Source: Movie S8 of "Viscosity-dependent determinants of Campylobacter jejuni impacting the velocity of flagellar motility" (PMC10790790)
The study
The authors measure how fast individual cells of C. jejuni strain 81-176, a bacterium with a single flagellum at each pole, swim in liquid media of different viscosities, and test whether two proteins, VidA and VidB, affect swimming velocity.

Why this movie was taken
It shows wild-type C. jejuni carrying a plasmid that overexpresses VidB from the strong flaA promoter, in addition to the normal chromosomal vidB gene. Cells were grown for 24 h as a standing culture at 37°C in microaerobic conditions, in Mueller-Hinton broth thickened with methylcellulose to 40 cP (high viscosity, non-Newtonian), then diluted in medium of the same viscosity and placed under a cover slip. A companion movie shows the same strain at 1 cP. Single panel, dark-field microscopy with a 100x objective: bacteria appear bright on a dark background; there is no fluorescent marker. The movie has 364 frames; frame interval and scale are not given, and no clock or scale bar is visible.

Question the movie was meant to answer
How do cells with extra VidB move in high-viscosity medium, and how much do individual cells differ?

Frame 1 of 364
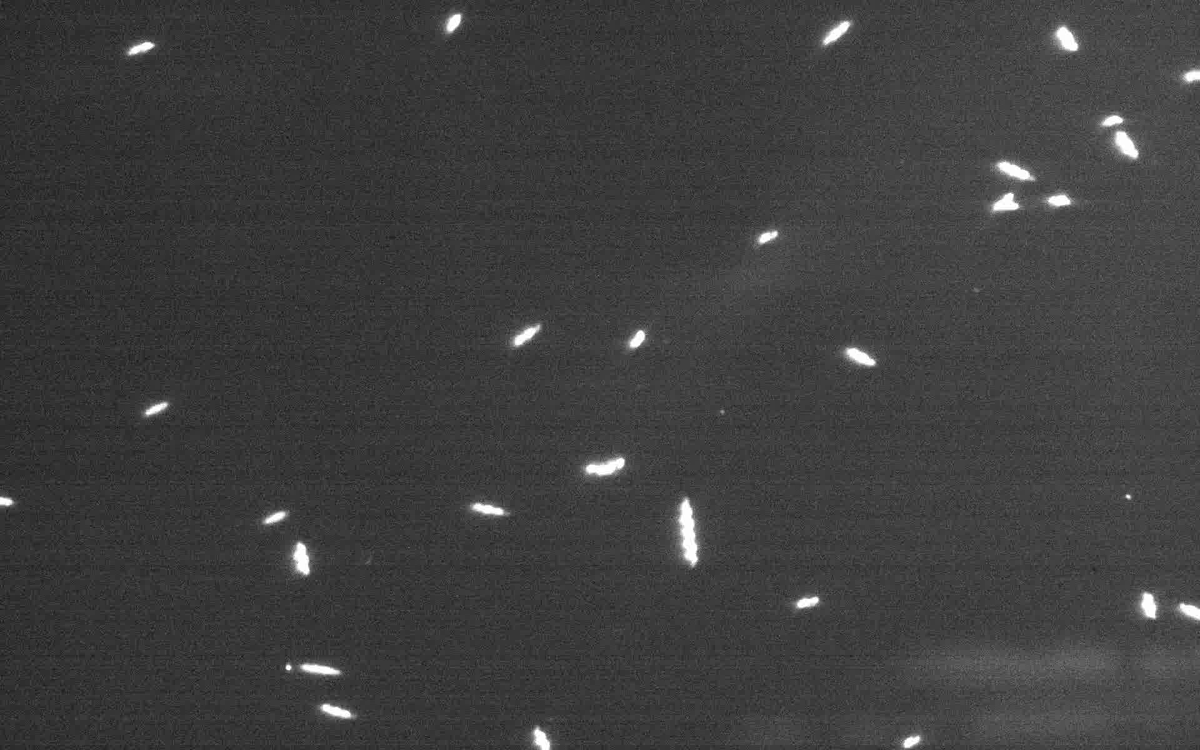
Each cell here is a *C. jejuni* rod with a helical body and a flagellum at each pole, too thin to be resolved. From other work, proton flow through the membrane stators turns each motor, and a wide ring of stators gives *Campylobacter* unusually high torque. In swimming cells, the leading filament typically wraps back around the body while the trailing one pushes, and the helical body helps unwrapping when the cell reverses direction. In viscous medium this corkscrew is thought to help convert rotation into thrust, while drag loads the motors. Methylcellulose also forms a polymer network, so cells may not experience one uniform viscosity.

The experiment asks whether extra VidB, made from the flaA promoter on top of the chromosomal copy, changes swimming speed, and how far cells differ when plasmid dose or motor state varies.

About 25 cells lie scattered in many orientations, mostly single, with a few close together. Most are short, and several show the scalloped outline of a helical body. One is two to three times longer, with several turns, and is probably an undivided cell or an unseparated pair. One frame cannot tell swimmers from stalled cells, so motility is still unknown.

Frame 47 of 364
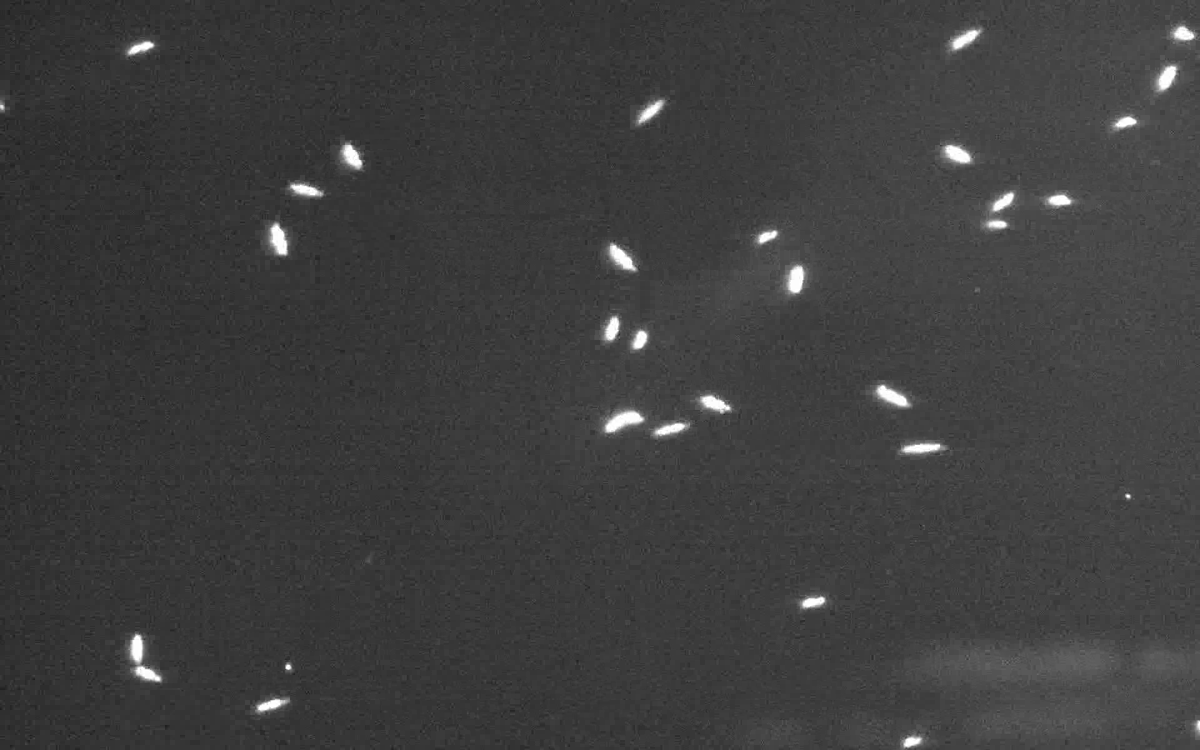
Most of these cells are swimming strongly, so their motors still deliver useful thrust at 40 cP. Swimmers travel in many directions on nearly straight paths aligned with their long axes, which a shared flow could not produce, although cells stuck to the glass would not reveal a slow drift.

Not every run is persistent. One rod with no close neighbour slows over about three frames, stops near frame 12 and backs up along its own axis at its earlier pace. A broad rod left of the curved cell backs up for about a body length from frame 38, then resumes its course by frame 43. In *C. jejuni*, such reversals follow a swap in which filament is wrapped (PMC7332011); the filaments are not resolved here.

Swimmers differ in speed: the fastest clear rod covers about 2.7 times as much distance per frame as the slowest, each at a fairly steady pace. The long helical cell is also fast, leaving within 16 frames, so extra length has not stalled it. VidB dose, motor state or local polymer could contribute.

About eight cells stay put, probably stuck to glass or inactive. The curved central cell swings through almost half a turn while shifting only about a body length, so it turns far more than it travels.

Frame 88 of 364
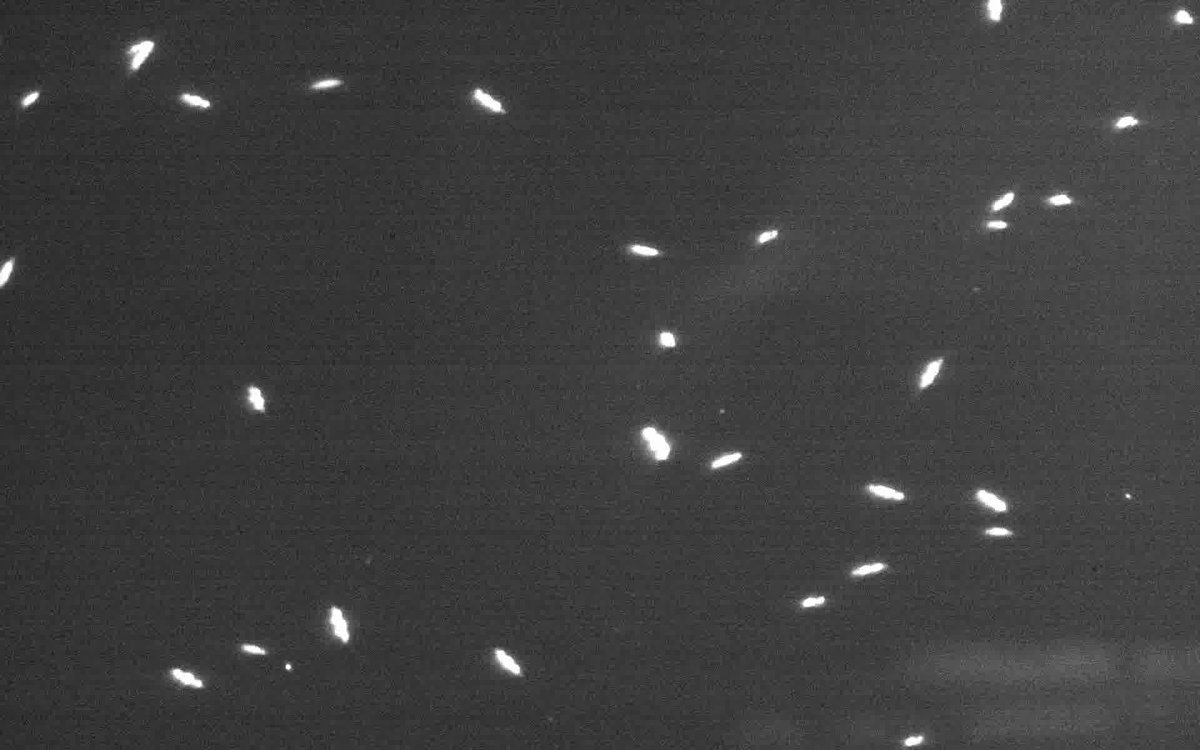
Straight running still dominates, with one more clear reversal. A *C. jejuni* rod swims away from the large curved cell, stops near frame 65, then backs along nearly the same line without turning its body, returning about a fifth more slowly. Motor switching would explain this, as in the earlier turnarounds.

Other swimmers hold course for many body lengths at nearly constant pace, so their motors probably work under a stable load. The fastest rod still covers about three times the distance per frame of the slowest, which shows that individual speeds differ but not whether VidB dose is the cause.

The small cell just above the curved one loses its hold. Around frames 45–54 two swimmers brush past it, the second overlapping it; its axis swings by roughly 20–30° and it then creeps steadily sideways for about a body length. The passing cells may have freed it from the glass, though its adhesion could also have failed by itself. Whether it then drifts or pushes itself is not yet clear.

The large curved cell swings through roughly another quarter turn in the same sense, mostly late, and shifts about a body length. Six or seven other cells remain fixed as swimmers pass, consistent with adhesion or inactive motors.

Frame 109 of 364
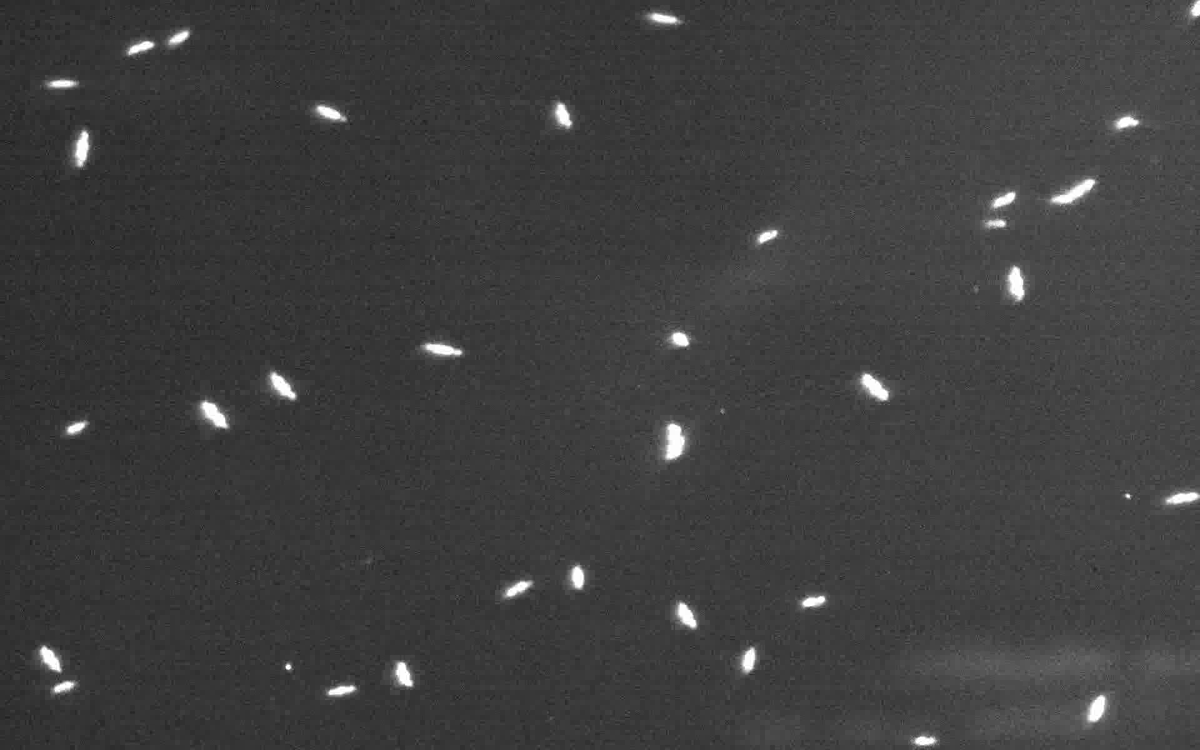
Reversals continue: a *C. jejuni* rod entering below the curved cell swims up for about five frames, backs up from frame 98 to 101 along its own axis, then resumes its first course. Nothing touches it, so spontaneous motor switching fits, and runs can be as short as a body length or so.

Most others keep running, and the wide spread in speed persists. Two rods starting about three body lengths apart differ almost threefold: the fast one crosses about a dozen body lengths and the slow one four or five, yet both hold nearly straight courses without stopping. The slow cell is therefore not simply pausing or reversing. Their nearby starts make a broad viscosity gradient an unlikely explanation, but motor output, flagellar state, distance from the glass or VidB dose could differ, and none is measured here.

Two rods meet almost head to tail and pass; afterward the larger veers slightly and slows, perhaps through contact or hydrodynamic drag.

The large curved cell swings 30–40°, partly as a swimmer passes beside it, then barely advances. That neighbour may have pushed it, although the turn has the same sense as before, which fits its own flagella. Most fixed cells stay put as others swim past, while a second non-swimmer, far from the first, begins to creep in the same direction as the small cell.

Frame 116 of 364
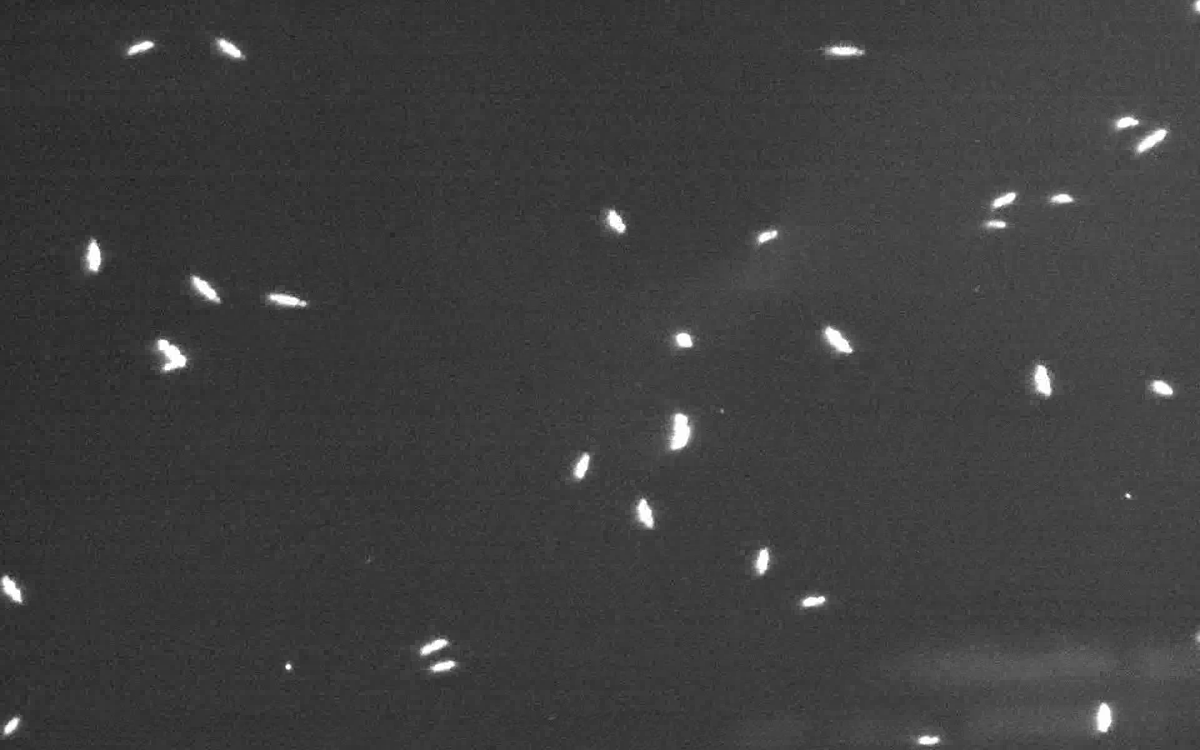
Persistent running continues in most of the *C. jejuni* cells I can follow, but one rod shuttles. At the lower right it swims slowly inward, turns back near frame 110, and turns again by about frame 115, covering less than a body length each way while its axis stays nearly fixed. No cell touches it, so repeated spontaneous motor switching is likely. Swimmers make one doubled step together, which points to a skipped frame and not a burst of speed.

Speed differences persist. The fastest clear swimmer covers about three times the distance of the slowest. Even two neighbours on nearly parallel courses differ about 1.7-fold, so swimming direction cannot explain their difference. Motor output, body shape or VidB dose could.

A small rod converges on the slower neighbour and overlaps it in a V, but the slower cell keeps its pace and heading, so there is no sign yet of collision or attachment. Elsewhere, an apparently long cell resolves into a swimmer leaving a fixed cell, which stays in place, consistent with adhesion to the glass. The large curved cell barely advances, still without effective thrust.

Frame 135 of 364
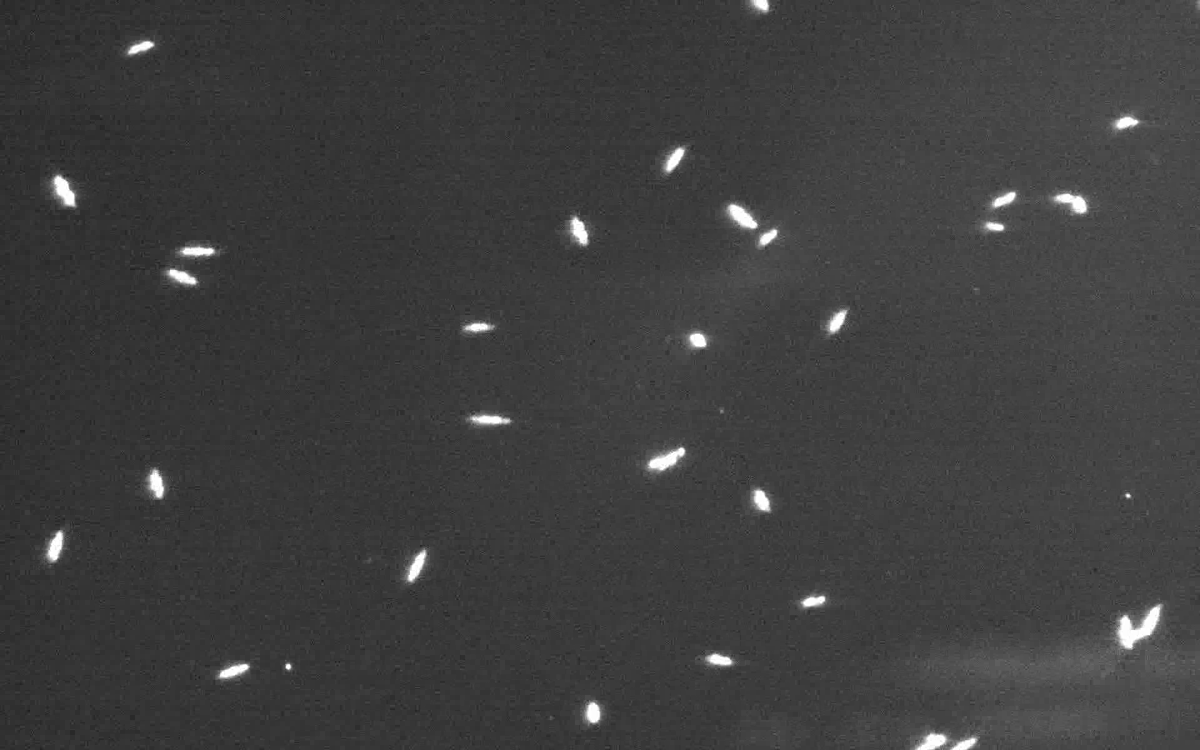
Most of these *C. jejuni* cells keep running steadily through crowded crossings, so brief close encounters do not usually halt their motors. The V-shaped pair separates within three frames and both rods swim on, which supports a passing encounter, probably at slightly different depths, and not attachment. Another swimmer overlaps a fixed cell and emerges beyond it while the fixed cell stays put.

That swimmer is slow, yet straight and steady. A rod elsewhere covers about 2.6 times as much distance over the same 13 frames, so the wide speed spread persists; VidB dose remains only one candidate.

Courses are not all straight: one rod bends through about 30° while still advancing, its body turning with the path. Surface drag or uneven polymer could steer it this way without motor reversal.

The large curved cell swings roughly 60°, mostly early, while shifting about one body length. Swimmers pass nearby, so outside flow may contribute, but its own unbalanced flagella could also drive the turn.

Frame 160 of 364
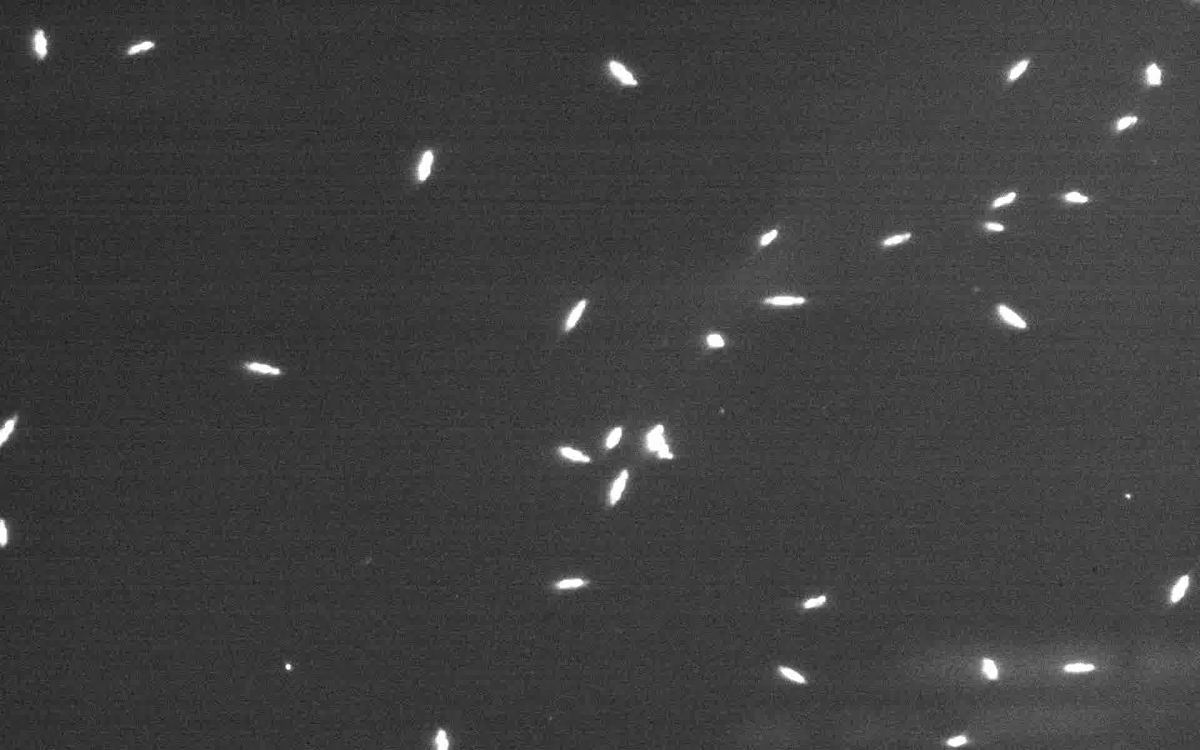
Motor switching now shows in several *C. jejuni* cells. The long rod left of the large curved cell advances, turns back at about frame 141 and swims off the other way without rotating its body, about equally fast. Either pole can therefore apparently push effectively at 40 cP. Reversal precedes its brief overlap with another swimmer, so that contact did not cause it. That other swimmer slows to a near stop by frame 159, as cells here do just before turning back.

A broad rod far above and left of the curved cell also reverses, at about frame 156, but returns at only about half its earlier pace, so the two directions are not always equal. A fourth rod, at the lower right, turns back at about frame 156 and stalls again near frame 160. Frequent turnarounds of this kind fit the short runs and reversals known as darting motility (PMC7332011).

Most others run steadily. The fastest covers about three times the distance of the slowest, keeping the earlier spread.

The large curved cell swings roughly 80–90° with little displacement, again in the same sense. Much of this turning occurs with the nearest swimmer at least two body lengths away, favouring its own unbalanced flagella over passing flow, although late neighbours could contribute.

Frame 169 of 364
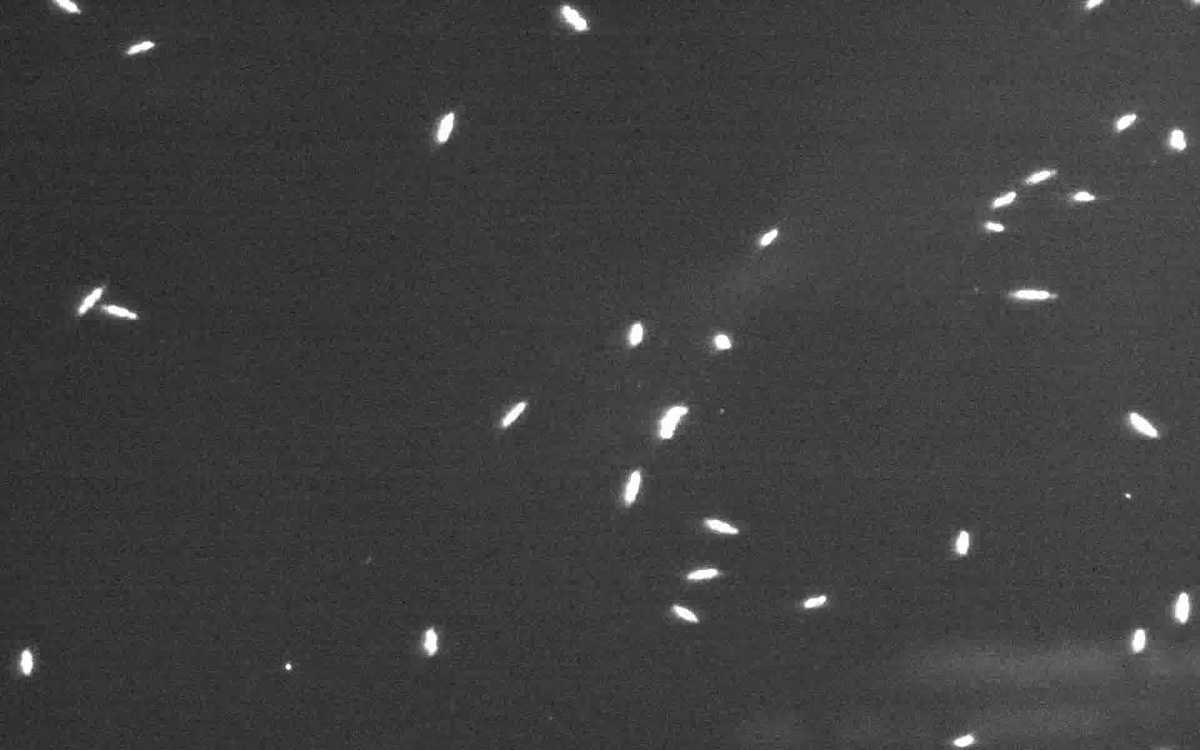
Reversals dominate this stretch: four *C. jejuni* rods turn back within nine frames. The rod just below the large curved cell swims up beside it, turns back within about two frames, and retreats along nearly the same line at a similar pace. It turns right against the curved cell, so contact could have helped trigger it. The slender rod left of the curved cell, which had nearly stopped, also retreats at full pace, with nothing touching it as it turns. The lower-right rod swims down, turns up as it meets a level swimmer near frame 165, and turns again near frame 168. The broad rod at upper left backs slowly upward, then restarts downward at about frame 168. Both spontaneous switching and contact could therefore be at work.

Other swimmers keep their courses, and one again passes a fixed cell without stopping. Among cells that keep running, the long, nearly level rod travels about 3.5 times as far as the slowest. The broad rod covers less ground still, but only because it is backing slowly and about to switch, so motor state clearly adds to the spread in net speed.

The large curved cell swings roughly 60° but shifts less than a body length. Its neighbour lies alongside during much of this turn, so pushing or local flow may contribute here.

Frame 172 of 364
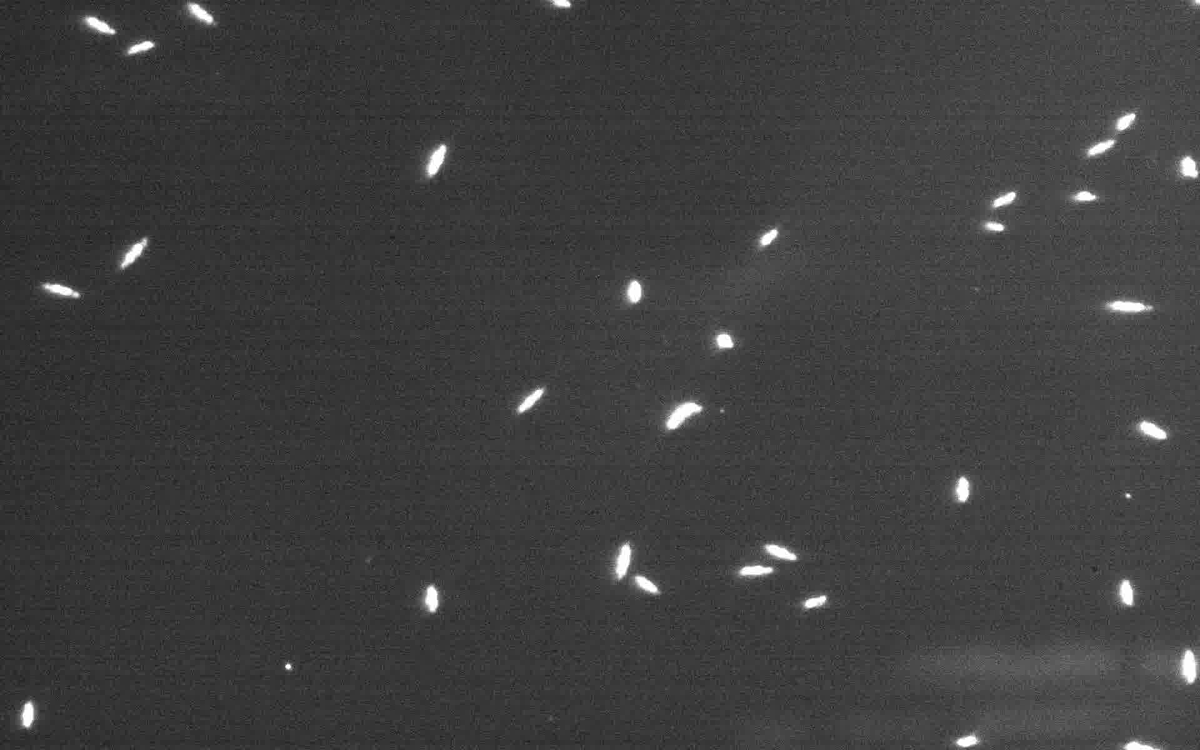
Repeated motor switching shows clearly in one *C. jejuni* cell: the slender rod just left of the large curved cell, which had been retreating at full pace, turns around at about frame 170 and swims back toward its earlier position along its long axis without rotating its body. No cell touches it, so this reversal does not need contact. It is about equally fast both ways. Near the right edge, another swimmer advances and then stops almost completely; a motor pause, the start of a switch or brief adhesion could explain this.

The rod that reversed beside the curved cell keeps retreating at a steady pace, so its switch produced a sustained run. The broad rod at upper left likewise keeps swimming downward after its latest turn. Two rods at far left cross and separate with little change in speed or heading. Swimmers share another doubled step, again suggesting a skipped frame.

The curved cell swings roughly 20–25° and shifts under half a body length as that neighbour leaves, which favours its own flagella continuing to turn it.

